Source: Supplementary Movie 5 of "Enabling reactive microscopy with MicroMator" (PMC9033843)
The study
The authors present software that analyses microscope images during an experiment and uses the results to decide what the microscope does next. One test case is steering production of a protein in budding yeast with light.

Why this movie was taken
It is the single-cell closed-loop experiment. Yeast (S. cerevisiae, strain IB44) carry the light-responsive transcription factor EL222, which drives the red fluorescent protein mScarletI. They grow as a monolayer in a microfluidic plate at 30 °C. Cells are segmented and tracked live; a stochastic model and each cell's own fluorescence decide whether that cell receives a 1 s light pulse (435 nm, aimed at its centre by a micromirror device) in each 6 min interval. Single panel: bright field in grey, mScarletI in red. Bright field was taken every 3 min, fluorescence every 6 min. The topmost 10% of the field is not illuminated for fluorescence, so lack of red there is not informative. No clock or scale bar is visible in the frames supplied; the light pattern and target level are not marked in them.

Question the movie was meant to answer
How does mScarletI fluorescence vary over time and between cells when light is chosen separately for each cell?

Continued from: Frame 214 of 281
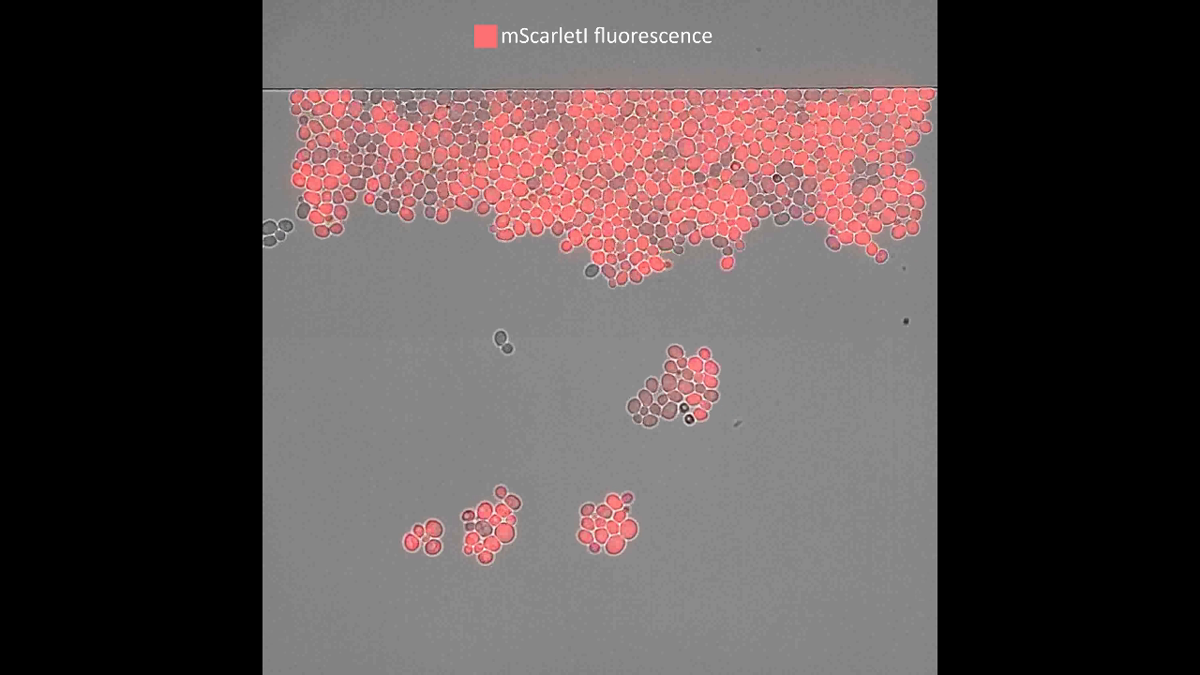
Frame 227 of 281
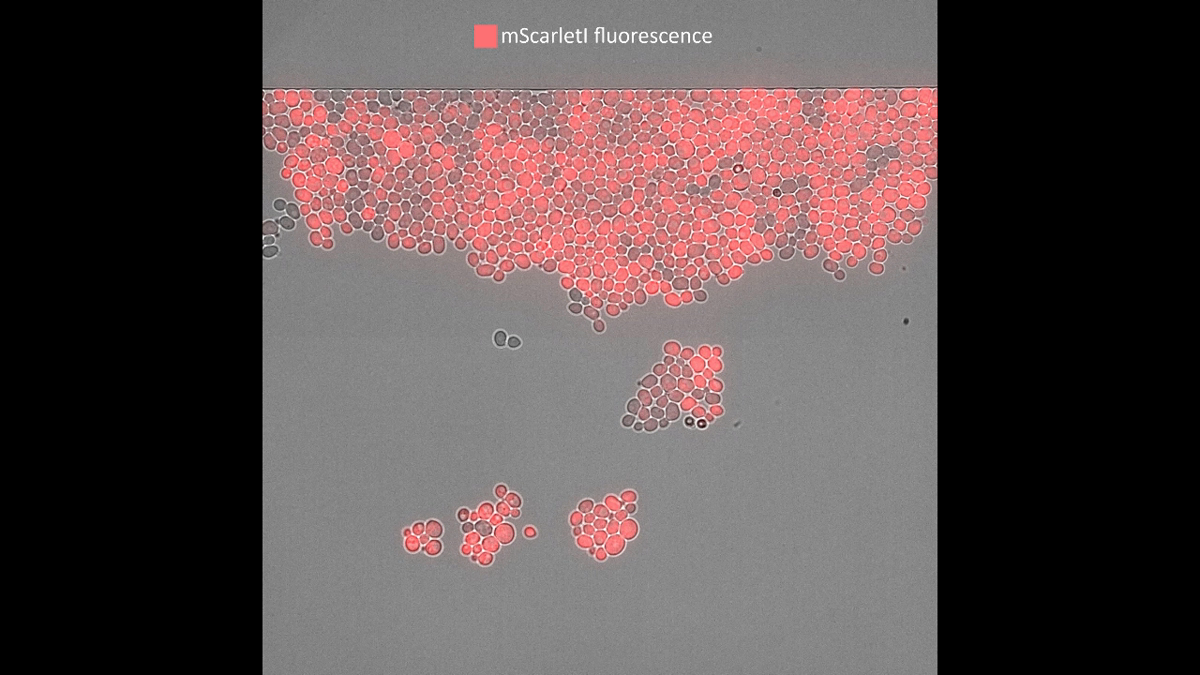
The second EL222-driven wave is probably cresting: over about 39 min growth begins to outpace reporter production in parts of the main colony. Several areas that were almost uniformly bright now mix bright and intermediate cells, and the dim patch along the channel edge widens. A gradual, patchy decline as budding pushes the colony outward fits fewer pulses plus dilution of stable mScarletI, although saturated display hides losses in the brightest cells. The lower clusters remain bright, so the turn is not universal.

Near the former far-right junction, the compact dim patch shrinks and becomes strung out. Some members probably brighten while dividing neighbours displace others. Beside the refractile cells, the cluster keeps its bright and dim halves, consistent with persistent lineage differences.

The isolated dark mother's bud enlarges and pivots, still without reporter. A bright single cell appears abruptly beside a lower cluster, probably an induced cell carried there after detaching.

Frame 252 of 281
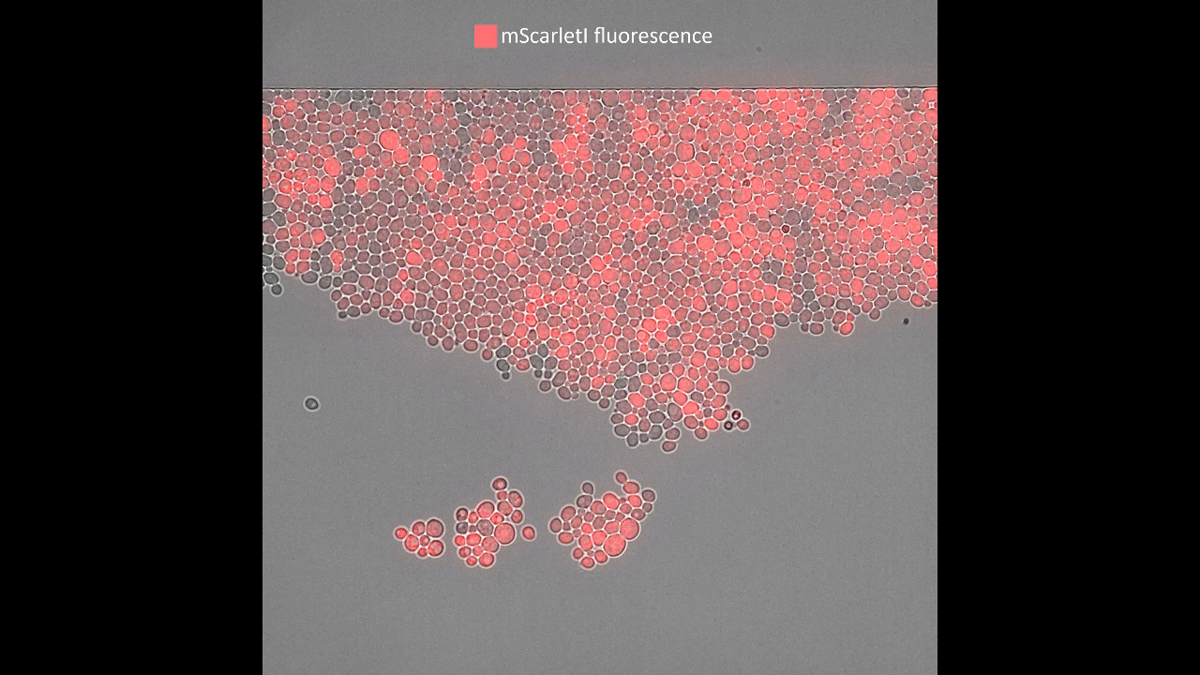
The yeast are now clearly past the second wave's crest: over about 75 min, growth dilutes mScarletI faster than most of the main colony makes it. The fade deepens gradually and affects many cells as budding continues, and a typical cell loses about a quarter of its displayed signal. The colony's interior expands at a pace that would double its area in roughly 2.5-3 h, which alone would dilute a stable protein by about as much, so fewer pulses plus dilution is sufficient and little net production need remain. Single cells and small blocks stay bright among dim neighbours, suggesting continued induction or a higher, display-saturated starting level. Individual control could widen such differences, as could transcriptional noise.

Expansion carries the colony into the cluster beside the refractile cells about a third of the way through. Bright and dim cells persist there, so contact again does not equalise expression. The isolated dark mother and its progeny add another bud, then join the colony's edge without visible reporter; they may be untracked or only recently within reach.

The lowest clusters stay relatively bright, but the rightmost adds dimmer peripheral cells, consistent with dilution through budding. The detached bright cell remains unbudded; it enlarges as its signal thins while its total signal hardly changes, as expected for stable protein with little new synthesis.

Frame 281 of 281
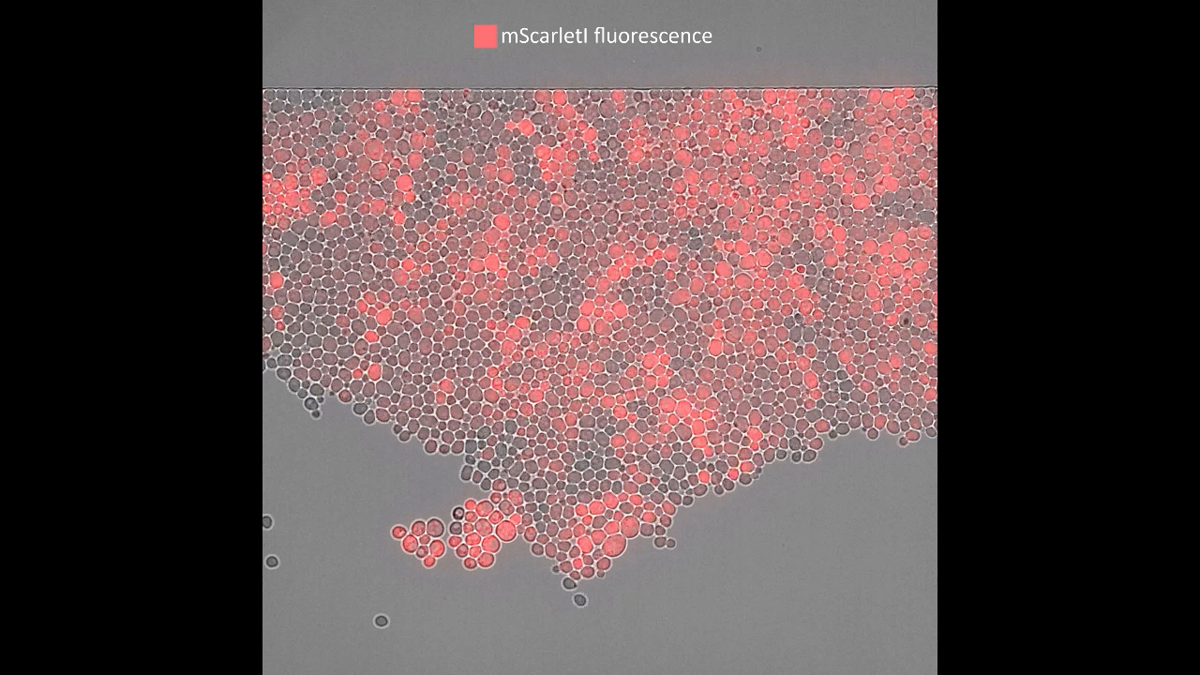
The yeast colony ends the movie still diluting mScarletI faster than most cells replace it. Over about 87 min it keeps expanding and the fade deepens, most evenly along its left flank. Scattered cells and short chains stay bright, notably an arc in mid-colony and a far-left patch. The typical cell loses a little under a third of its displayed signal, about what the colony's slowing expansion, short of one doubling, would do to a stable protein. Those that stay bright are therefore probably still being induced, although display saturation could hide losses.

The leftmost small cluster gains about one cell and stays brighter than the colony, though its largest cell is dim. Slow growth, and hence weak dilution, may partly explain its retained signal, so brightness need not mean more light. Stress or expression burden could slow it, and lost daughters could lower the count.

The colony absorbs the rightmost cluster, then touches the middle one, where one cell has turned persistently dark-rimmed, perhaps dying or tilted out of focus. The refractile pair vanishes one cell after the other as the expanding edge pushes against them, probably dislodged. A lone dark cell buds without visible reporter as the colony reaches it, and more dark cells arrive nearby.

Overall, two expression waves and persistent heterogeneity are clear; without targets or pulses, control accuracy cannot be judged.

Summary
Each yeast cell carries EL222. From other work, blue light makes it dimerise, bind its promoter and drive transcription, and it switches off quickly in darkness. mScarletI appears late (half-maturation about 31 min in yeast, PMC8938947) and is probably lost mainly by growth dilution, so cells rise and fall on different clocks.

Timing from frame 94, after the caption still, at 3 min per frame: sparse budding cells start with almost no reporter. mScarletI first shows within about 10 min (frames 96–98), is strong in some cells by 40 min (frame 108) and climbs to 75 min (frame 119). By 2.75 h (frame 149) the brightest cells are fading while most dim ones gain, so the average holds a plateau. Expression rises again from nearly 4 h (about frame 171), reaches most clusters by 6 h (frame 214) and crests just after (about frame 217). Production then falls behind growth in much of the main colony, and by 9.4 h (frame 281) the typical cell is back near first-wave levels, with scattered bright cells and chains. Budding, pushing and arriving cells meanwhile build a nearly continuous sheet.

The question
The movie answers this partly. Over time, mScarletI rises from almost undetectable (frame 94) through a moderate first wave and plateau (frames 108–170) to a second wave roughly twice as high (frame 214), then halves (frames 217–281). Between cells it always varies once induced: touching neighbours differ severalfold, bright cells occur in blocks, and one cluster holds induced and fading halves at once (frame 214). Relative variation is widest at onset, when some cells are bright and others dark, looks narrowest near the crest, partly because saturation flattens the brightest cells, and widens again late. A similar plateau and second rise appear in the companion open-loop and population-feedback movies, where cells share one light profile, so the waves probably reflect a common target rather than individual decisions. The movie cannot show whether cell differences come from individual light decisions, noisy transcription or inheritance, because pulses and targets are unmarked.

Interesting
1. The two lowest left clusters grow slowly and end brighter than most of the colony. Between frames 214 and 281 (about 200 min) the leftmost goes only from about five to eight cells; up to frame 258 the two would need over 3 h to double in area, against about 2 h for the rightmost. Slow dilution could hold their reporter, but both faded after the first wave despite slow growth, so it is not the whole story; expression burden, ageing or lost daughters could explain the slow growth. The association is moderately sure, its cause is not. Test: correlate each cell's growth rate with reporter under identical pulses, and with a non-expressing control.

2. Bright and dim blocks persist among touching cells (frames 214, 281), suggesting that sisters share inherited reporter or promoter responsiveness. Moderately sure; shared light could mimic this. Test: track lineages under uniform pulses and ask whether sisters' production rates match better than unrelated neighbours'.

3. Arriving dark cells bud without visible reporter (around frame 214), suggesting little leak in darkness and little activation by imaging light. Moderately sure, since their identity is unknown. Test: image IB44 without pulses, and confirm the newcomers respond when lit.

